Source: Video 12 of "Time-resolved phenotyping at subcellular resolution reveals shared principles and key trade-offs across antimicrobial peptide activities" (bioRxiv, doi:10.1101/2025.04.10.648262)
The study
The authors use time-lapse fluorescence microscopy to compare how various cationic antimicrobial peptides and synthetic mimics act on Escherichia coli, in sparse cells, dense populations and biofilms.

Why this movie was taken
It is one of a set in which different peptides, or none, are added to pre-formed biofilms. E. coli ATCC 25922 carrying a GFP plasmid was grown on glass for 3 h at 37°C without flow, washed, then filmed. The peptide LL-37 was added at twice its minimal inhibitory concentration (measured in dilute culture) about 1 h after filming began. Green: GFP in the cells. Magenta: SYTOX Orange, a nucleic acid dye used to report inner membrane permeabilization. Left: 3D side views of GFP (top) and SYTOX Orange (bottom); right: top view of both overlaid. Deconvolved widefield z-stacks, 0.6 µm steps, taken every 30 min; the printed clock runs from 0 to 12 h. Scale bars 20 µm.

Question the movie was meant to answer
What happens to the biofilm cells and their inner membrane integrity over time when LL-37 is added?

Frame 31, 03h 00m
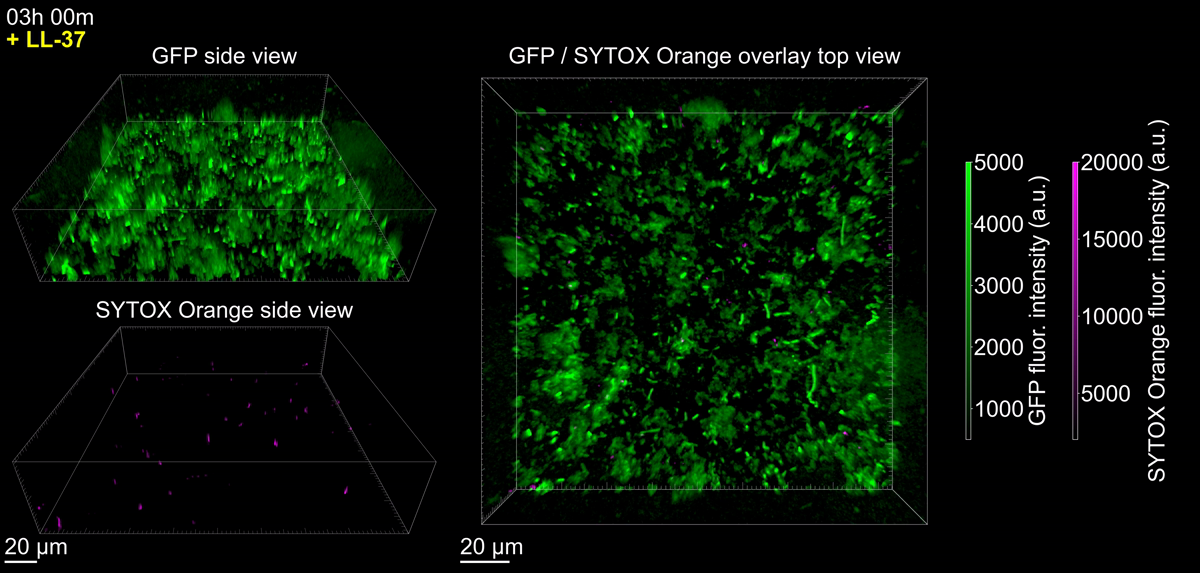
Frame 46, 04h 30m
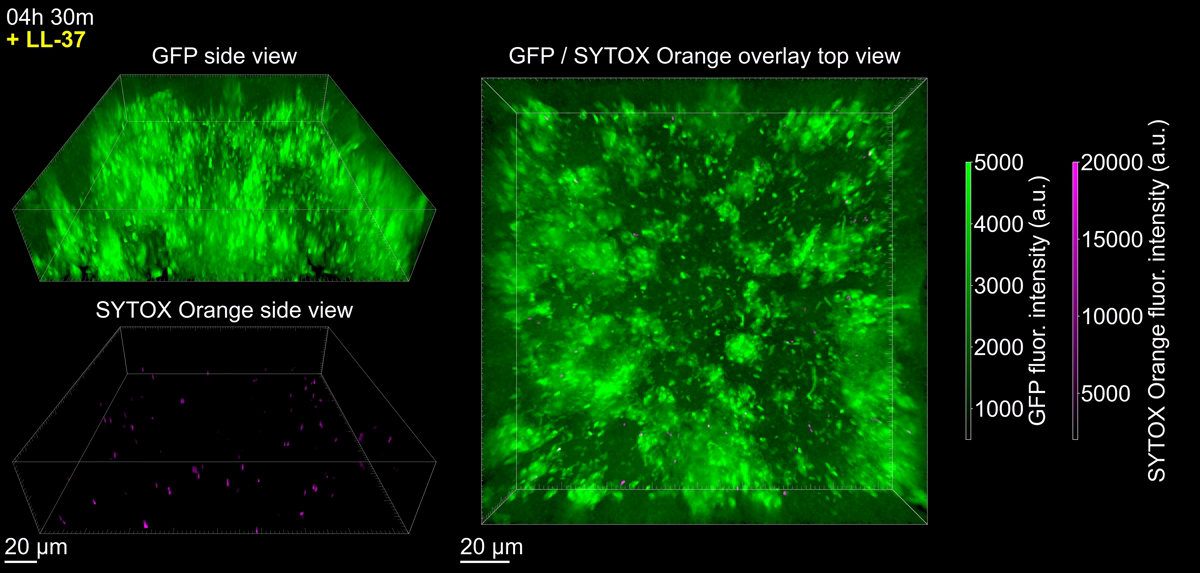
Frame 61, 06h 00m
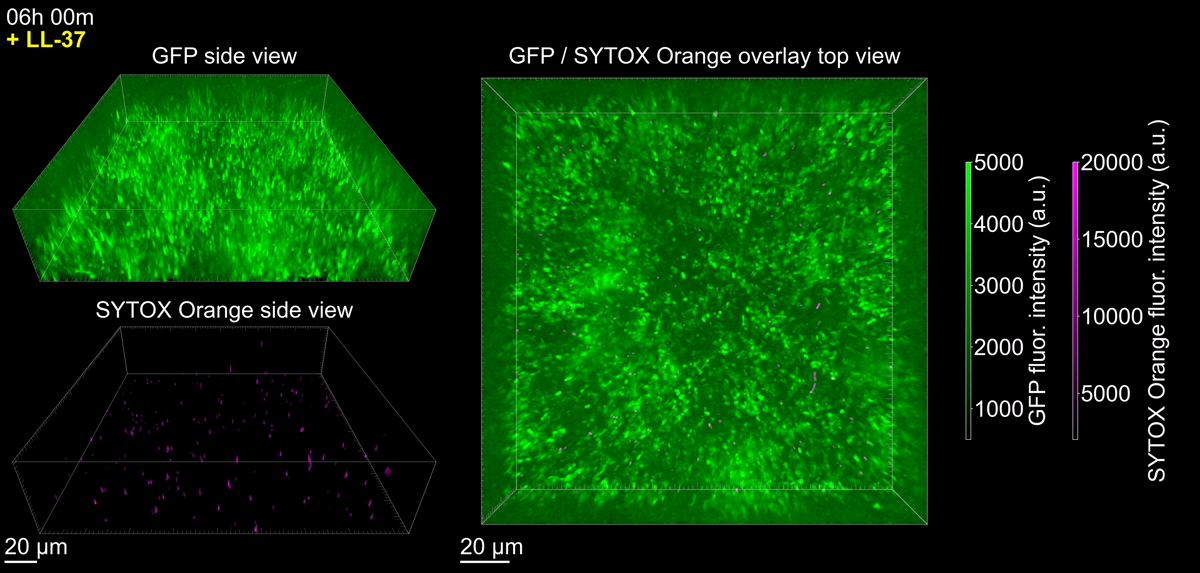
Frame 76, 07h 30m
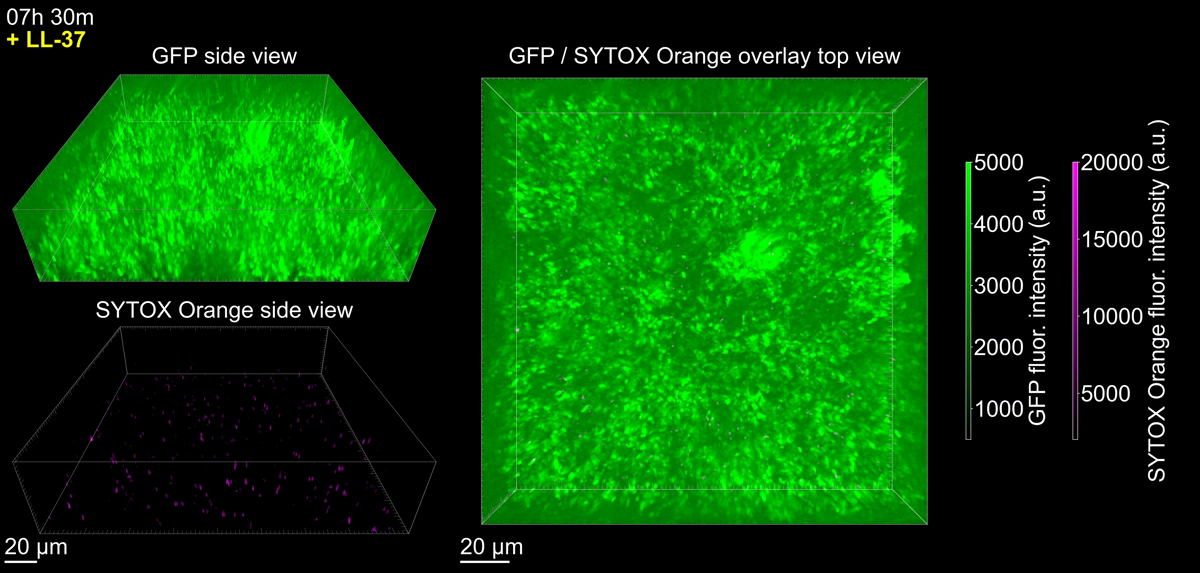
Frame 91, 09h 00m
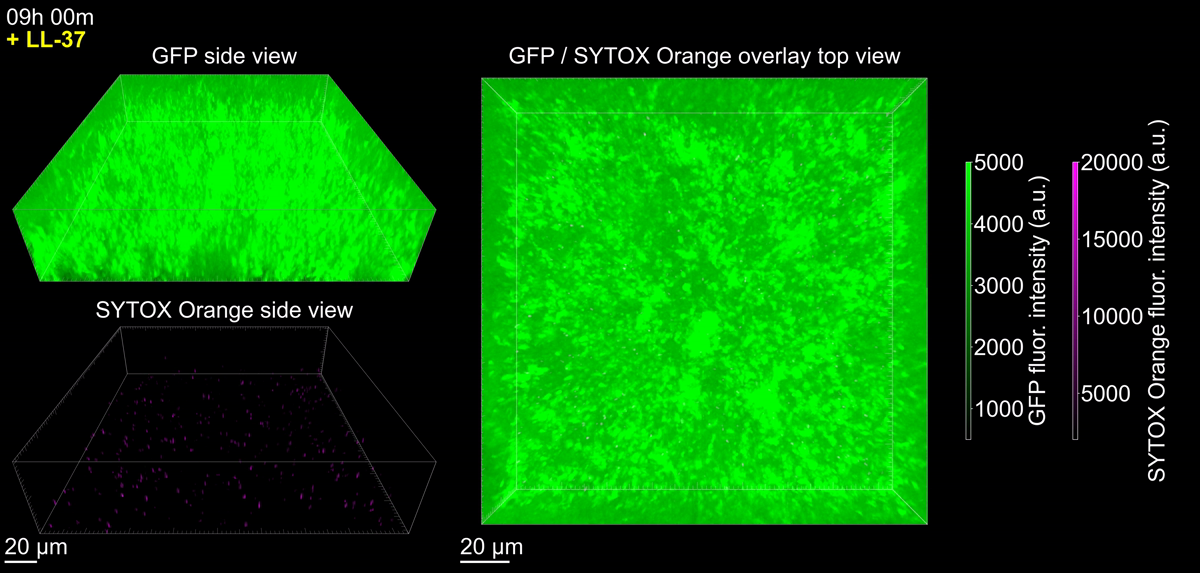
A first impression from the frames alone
A second, larger and fainter set of permeabilized cells appears hours after the first wave, while the biofilm expands. Seen: stained cells fall to about 35-45 by 3 h to 3 h 30 min, climb to about 60 at 4 h 30 min and 150 at 6 h, then hold near 200 from 6 h 30 min to 9 h. Each is dimmer than in the first wave. Untreated biofilm in the same set shows ten or fewer, so the peptide is needed. One burst of absorption and killing predicts decline, not a higher return. Inference: peptide re-released from dead cells or matrix, delayed death of injured cells, or new or settling cells meeting peptide-coated debris. The rise begins around the loss of the tall mounds near 5 h, so dispersal may expose or deliver vulnerable cells. The larger biomass also raises absolute counts, so the fraction could be flat.

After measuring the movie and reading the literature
Dye-stained biofilm cells return hours after LL-37
In the one LL-37 biofilm movie available, a brief burst of leaky, dye-stained bacteria mostly disappears within two hours, and hours later a somewhat more numerous but fainter and fast-changing set appears near the glass; the movie cannot show whether these cells were newly damaged there or arrived already damaged.

What could not be tested comes first: the movie gives no stained fraction per cell, no peptide signal, no second LL-37 field and no time resolution to see single cells arrive or become leaky. The cause is therefore open.

What is seen: after LL-37, stained spots rise to 110 at 1.5 h, fall to 25 at 3.5 h, climb to 143 at 6.5 h and decline to 99 at 9 h; a side-view count agrees. This is 1 of 1 LL-37 movie. None of 4 other movies shows a fall and return: untreated never exceeds 6 spots, CecA and Indo rise once and decline, Bac7 rises slowly and stays.

The first description needs narrowing. The late set is larger only when faint spots count (143 against 110); among bright spots it is about 20 against 70, and summed stain is about a third. It peaks and declines rather than holding. Some first-wave signal is dotted trails, probably drifting objects imaged repeatedly.

Late spots lie near the glass, miss first-wave sites, and 98 of 141 at 6.5 h were absent 30 min before. With brightness matched, 85 of 266 faint late spots are found again, against 356 of 645 in CecA and 141 of 187 in Bac7, so the turnover is not a tracking failure. It is not special to the late set: only 18 of 140 first-wave spots are found again. Late scatter is random at 6, 6.5 and 9 h but mildly clustered at 4.5 and 7 h.

My leading inference, about 35%, is exchange near the glass after dispersal: already permeabilized cells come and go in a static well. LL-37-treated cells are known to stay permeable and retain peptide. Firmly settled cells should persist longer than these, which counts against it. Fresh low-rate killing and slow death remain possible; re-release is less favoured because LL-37 is reported as retained and modelled as not recycled. By the paper's GFP totals the stained fraction at 9 h is no higher than at 4 h, although spots tripled from 4.5 to 6.5 h while displayed GFP rose little.

The paper's text does not mention a second set, but Fig. S9D plots a dip and later rise in total dye, mixed with diffuse signal. Nearest known is Snoussi 2018, where peptide-retaining non-growing cells appear beside growing ones. The fall-and-return timing in a biofilm was not found in my searches. Deciding tests: peptide washout at 2-3 h, minute-scale imaging near 5 h, and stained counts per segmented cell in the deposited stacks.

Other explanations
1. Fresh low-rate permeabilization by residual or re-released LL-37 (about 25%). For: peptide needed, scattered, rises as the population expands. Against: LL-37 is retained by killed cells and modelled as not recycled; the source shows depletion at the front. Untested: no peptide signal in this movie.
2. Delayed death of cells injured at first exposure (about 15%). For: faint; Bac7 also stains slowly. Against: LL-37 permeabilization takes minutes to tens of minutes in the papers read.
3. Growth with a constant stained fraction (about 10% as whole cause). Normalization ran only roughly and goes against a rising fraction overall: GFP rises about 3.7-fold from 4 to 9 h (Fig. 6C by eye), spots about 3-fold (32 to 99). Against it as whole cause: spots went 43 to 143 from 4.5 to 6.5 h while displayed GFP went 110 to 134 (non-linear). This meets half of the first reader's refuting condition, so a transient rise in fraction remains possible, not shown.
4. Display threshold, haze or GFP bleed-through (about 5%). Against: the control has more displayed GFP earlier without spots; scaling factors were applied before rendering.
5. Red LL-37 aggregates (about 5%): intrinsic fluorescence reported at 30C; here 37C and 2 uM. Not excluded.
Unlisted causes: about 5%.

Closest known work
Nearest opened paper: PMC6298785 (Snoussi 2018, passages read). Same: LL-37 on E. coli gives peptide-retaining non-growing cells that appear after initial colony growth, beside growing survivors. Differs: agarose microcolonies, tagged peptide, no biofilm, no fall and return. Left as new: the timing (stained cells fall, then a fainter set near the glass) in one biofilm movie.
Source preprint (PMC13420454, text read by DOI): Fig. S9D plots the dip and rise in total dye, no cell-level account.
PMC6338858 (Zhu, passages read): retained LL-37 and lasting permeability; no second wave.
PMC12467774 (review, passages read): dead cells as peptide sinks; no delayed second killing in the passages read.
Abstract only: PMC5386105 (silver-killed bacteria kill others); PMC11774018 (slower LL-37 action on non-growing cells).

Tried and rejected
Low-threshold counts before 2 h: rejected, 672 false peaks at 0.5 h against 0 at >30. Re-brightening of first-wave cells in place: site match at chance. Field drift: best shifts 0-1 px while spots are numerous. Turnover as a faint-spot detection artefact: brightness-matched test in CecA, Indo and Bac7 gives higher persistence. Permanent accumulation of settled cells: turnover too high. Turnover as a feature unique to the late set: dropped, the first wave turns over faster. Fully random late scatter: narrowed, 4.5 and 7 h are mildly clustered. Could not be run: stained fraction per cell, peptide location, replicate LL-37 fields, arrival of single cells.

